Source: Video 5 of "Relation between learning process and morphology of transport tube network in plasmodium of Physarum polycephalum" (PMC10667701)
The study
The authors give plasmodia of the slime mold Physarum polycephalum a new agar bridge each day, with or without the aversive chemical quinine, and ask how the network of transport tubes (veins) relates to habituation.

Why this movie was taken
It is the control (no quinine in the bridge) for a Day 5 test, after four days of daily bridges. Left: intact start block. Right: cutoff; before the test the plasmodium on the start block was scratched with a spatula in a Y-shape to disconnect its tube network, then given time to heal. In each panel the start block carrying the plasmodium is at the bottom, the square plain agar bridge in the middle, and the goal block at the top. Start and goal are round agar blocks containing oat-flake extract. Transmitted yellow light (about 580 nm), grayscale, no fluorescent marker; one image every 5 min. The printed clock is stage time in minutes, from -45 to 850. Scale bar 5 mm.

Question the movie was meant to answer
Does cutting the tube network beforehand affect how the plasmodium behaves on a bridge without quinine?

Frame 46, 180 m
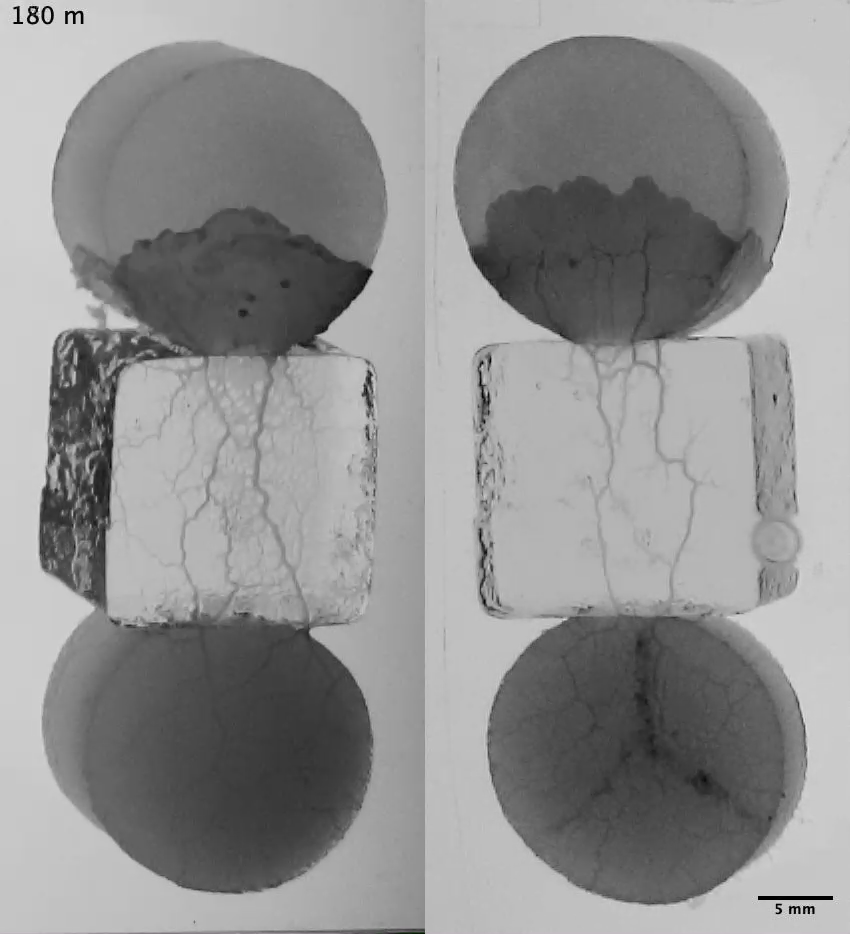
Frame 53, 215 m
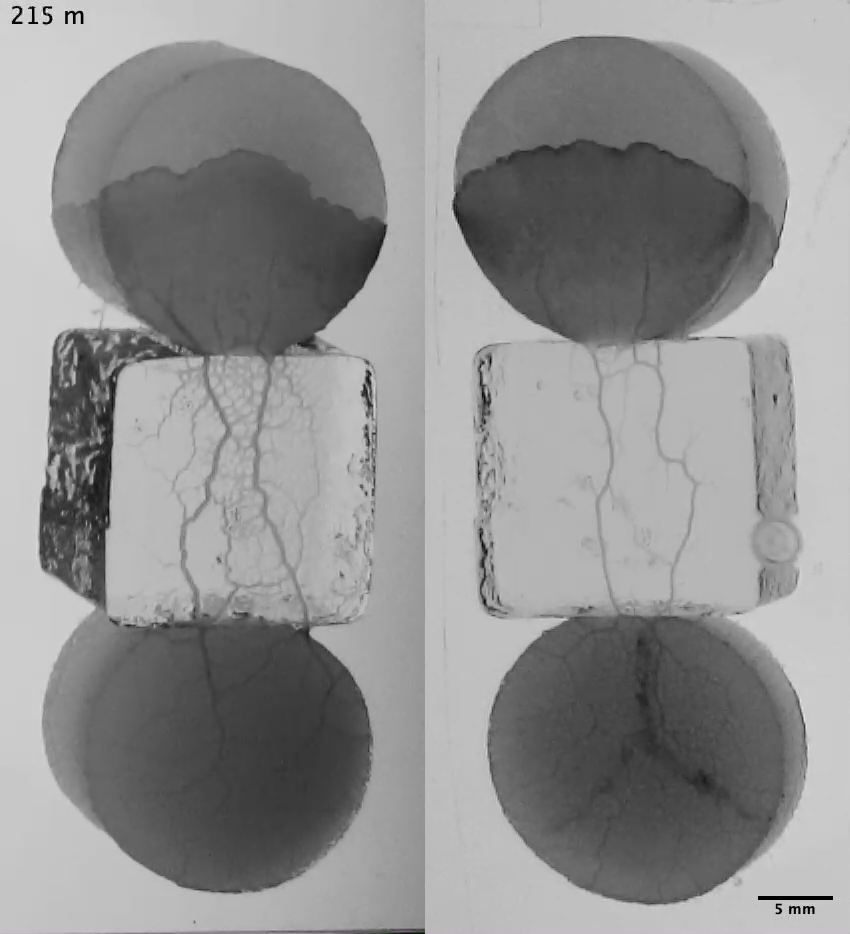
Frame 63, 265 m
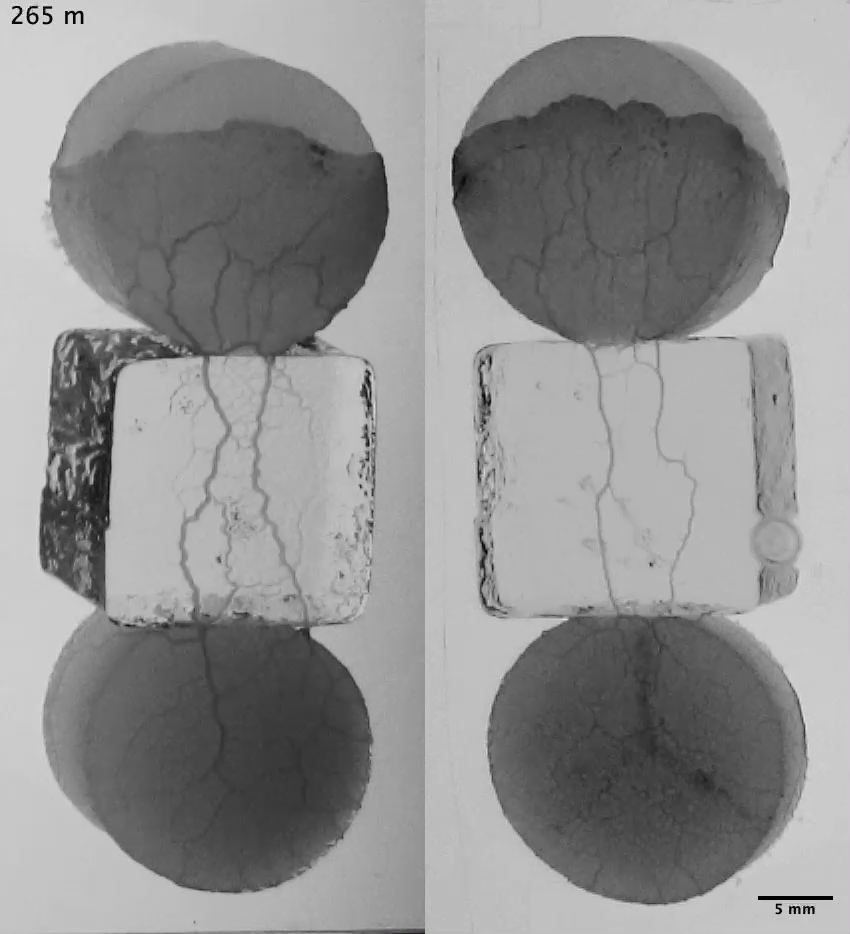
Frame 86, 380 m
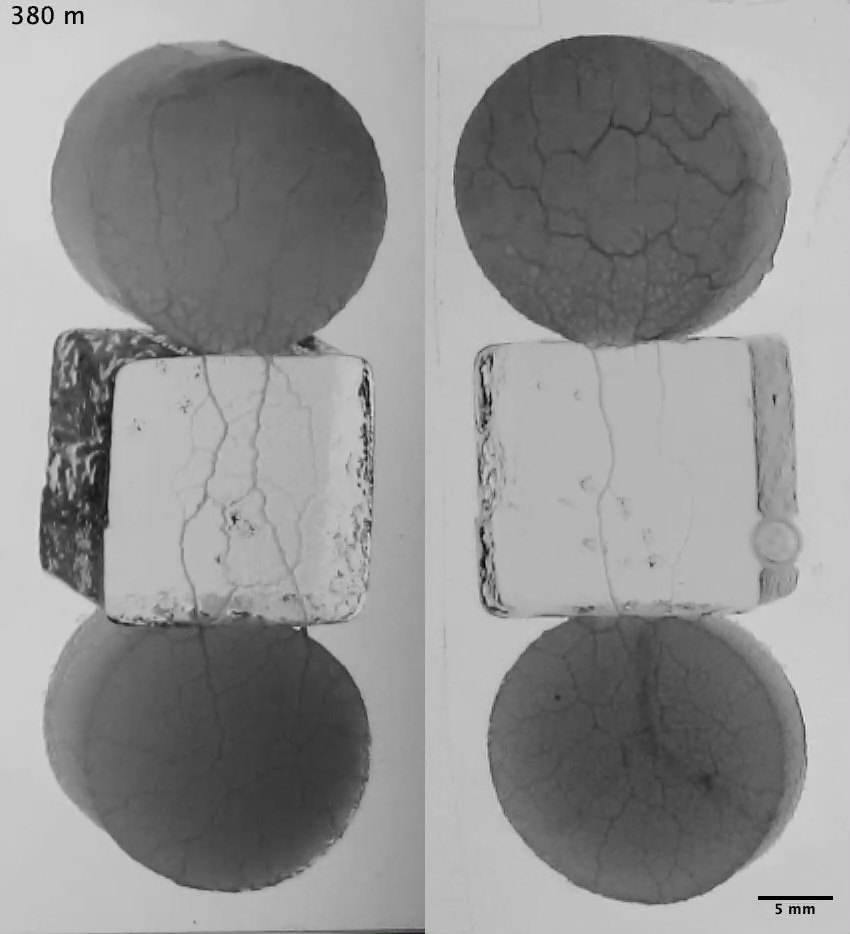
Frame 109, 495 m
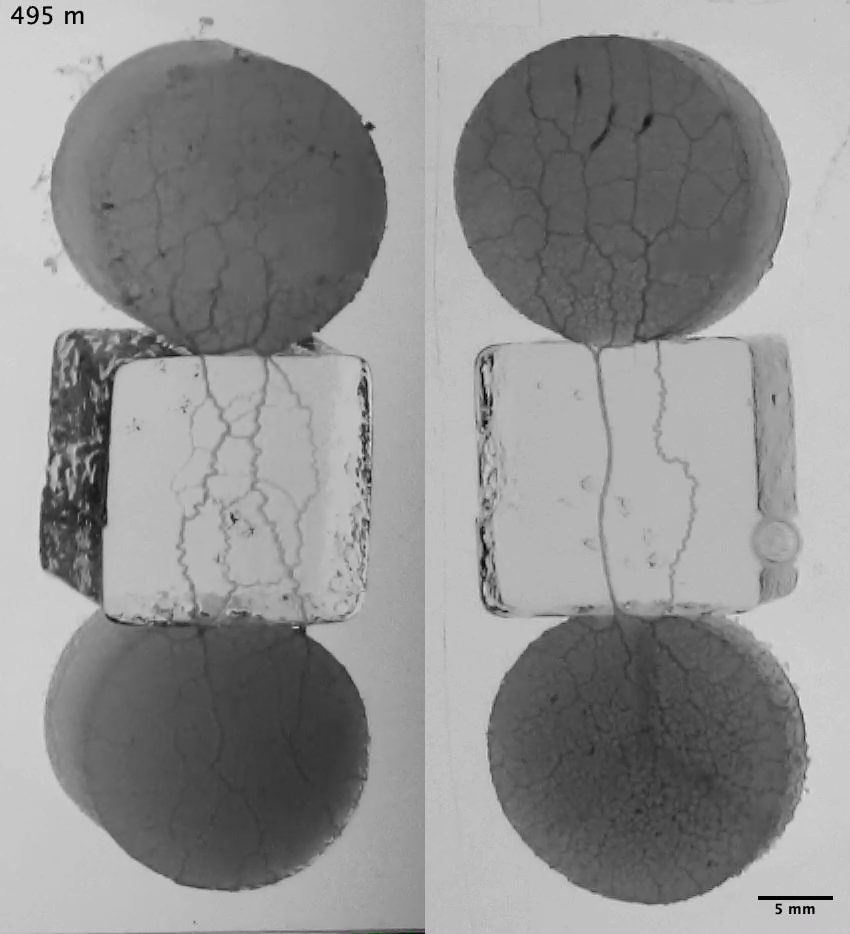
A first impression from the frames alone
Goal veins repeatedly blur into the sheet and return over tens of minutes. Seen: in the cut cell, goal veins are distinct near 185, 260-265, 310 and 380 min and weak or absent near 210, 285, 360 and (outside the bridge contact) 440 min. Fine perforations stay resolved at 360 min while veins are nearly absent, so focus or compression loss alone does not explain it. The intact goal also blurs near 305-310 min, then regains veins. Established: contraction pulses last about 1-2 min. Inference: a slower fill-and-drain cycle, or tube-sheet switching, may sit on top of the pulses, storing cytoplasm in the sheet and then recarving channels. Aliasing of fast pulses at 5 min sampling is a real alternative, although near-total loss of veins seems large for one contraction phase.

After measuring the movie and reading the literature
Slime mold veins fade and return, roughly hourly
While a slime mold spreads over a new food block, most of the veins it has just laid fade into an even sheet and come back about every 75 minutes for a few rounds before settling, much slower than its one-minute pulse; why is not known.

What could not be tested comes first. No movie samples the goal fast enough to follow the one-minute contraction, cytoplasmic flow was not imaged, and the timing against the front has no surrogate control. The existence of a slow cycle is therefore well supported; its cause is not.

When a plasmodium covers a fresh food block, its veins might be expected to appear and then coarsen. In both cells of this movie they instead fade and return. On the cut cell's goal veins are clear near 190 min, nearly gone near 215, back by 255, weak at 285, strong at 315, faint at 345-370 and back at 380. The intact cell fades more deeply, not less. Slow variation collapses later, so the cycle does not last to the end of the film.

Across S3-S6, 14 goal panels gave 42 trough intervals with a median of 74 min, ranging from 32 to 145. The autocorrelation rebound beats an AR(1) null in 11 of 14 panels, and in only 1 of the 2 in this movie; pooled, 0.455 exceeds the largest surrogate mean, 0.226. Panels share lineages and days, so they are not 14 independent samples.

Aliasing is unlikely but not excluded. S3 runs at about 1 min per frame. Viewed at 2 min, one episode shows smooth vein emergence over 20-30 min, and contrast stays correlated over 2 min in 8 of 8 panels (r 0.76-0.93). Background is stable, but one agar edge correlates +0.59 with vein contrast and another -0.53, so a small imaging contribution remains possible.

Two causes were examined. Sheet storage predicts a darker sheet when veins fade: 4 of 10 panels agree, including both S5 cells, and 6 disagree. Feeding of front surges predicts veins near peak front speed: 5 of 10 panels agree, S5 in 0 of 2. Neither is established. Routes are partly redrawn: in S3 Day 1 peak and later maps agree (r 0.73-0.93) and differ from the 234 min trough (0.24-0.33), yet the shallow 330 min trough agrees with them too (0.78-0.84); S5 cut frames 72 and 86 match at only 0.52.

The parts of the paper read do not report this. Fig. 6 plots tube angle and Fig. 2 stops before the effect; Fig. 7, for S4, was not viewed. Nearest opened work is Marbach et al.: single-vein adaptation over 10-100 min and rare cycles of about 20 min. What remains as new is the collective, roughly 74 min fading and return on a food block, not found in eight searches, though older literature was out of reach. I class it as a new case of a known kind.

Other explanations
1. Irregular slow remodelling without a set period: 15%. For: 3 of 14 panels inside the null, intervals 32-145 min, one null model. Against: pooled rebound 0.455 vs null maximum 0.226.
2. Aliasing of the contraction (48-79 s from the paper's angular frequencies): 7%. For: neither 5 min nor 2 min sampling resolves it, and fast scatter late in S3/S4 probably is this. Against: gradual change at 2 min, r 0.76-0.93 at 2 min lag in 8 of 8, similar period at both samplings.
3. Focus, exposure or compression: 3%. For: edge correlation +0.59, noise +0.40, fine compression smoothing at low contrast. Against: other edge -0.53, stable background, perforations resolved at 360 min while veins are faint, effect in 4 movies.
4. Fill-and-drain storage in the sheet (first reader): predicts a darker sheet when veins are weak. Sign correct in 4 of 10 panels (S5 cut -0.46, S5 intact -0.13, S3 D1 -0.25, D2 -0.42), opposite in 6 of 10 (+0.12, +0.40, +0.36, +0.67, +0.69, +0.23). Not established as a general cause; not excluded in S5.
5. Shared outside driver (temperature, lamp): the two S5 goals are uncorrelated (r=0.06), though this is one pair. Unlikely.

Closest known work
PMC10234634 (Marbach 2023; passages opened) is nearest: veins adapt over 10-100 min, vanish over 15-40 min, and rarely show long cycles of typically 20 min. Same: slow vein change far beyond the 1-2 min pulse. Left as new: collective fading and return over much of a freshly covered food block, about 74 min apart.
PMC8782570 (Fleig 2022; passages opened): growth bursts paired with a contraction mode; data detrended over about 200 s, which removes slow change.
PMC7810851 (Patino-Ramirez 2021; passages opened): network dynamics on neutral, nutritive and adverse agar; no periodic loss in the passages returned.
PMC8789834 (passages opened): mesh then refinement; no repeated cycle in passages returned.
PMC6478327: abstract opening only; fast periodic streaming.
From general knowledge, older Physarum work describes multi-period rhythms and pulsed migration; it was not reachable here, so priority is untested.

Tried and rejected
Whole-goal vein metric: contaminated by dark clumps at the front; replaced by the bridge-side half. Sheet storage in antiphase with veins: 4 of 10 panels only. Front coupling as a general rule: 5 of 10 only, 0 of 2 in S5. Cut versus intact effect: one cell each, and intact is deeper. S1 as an independent repeat: same specimens as S3. Cycle lasting to frame 180: slow variation collapses. S3/S4 as interpolated 5 min images: differences vary only by several percent with frame index mod 5 and never approach zero. Veins always returning to the same routes: mixed.

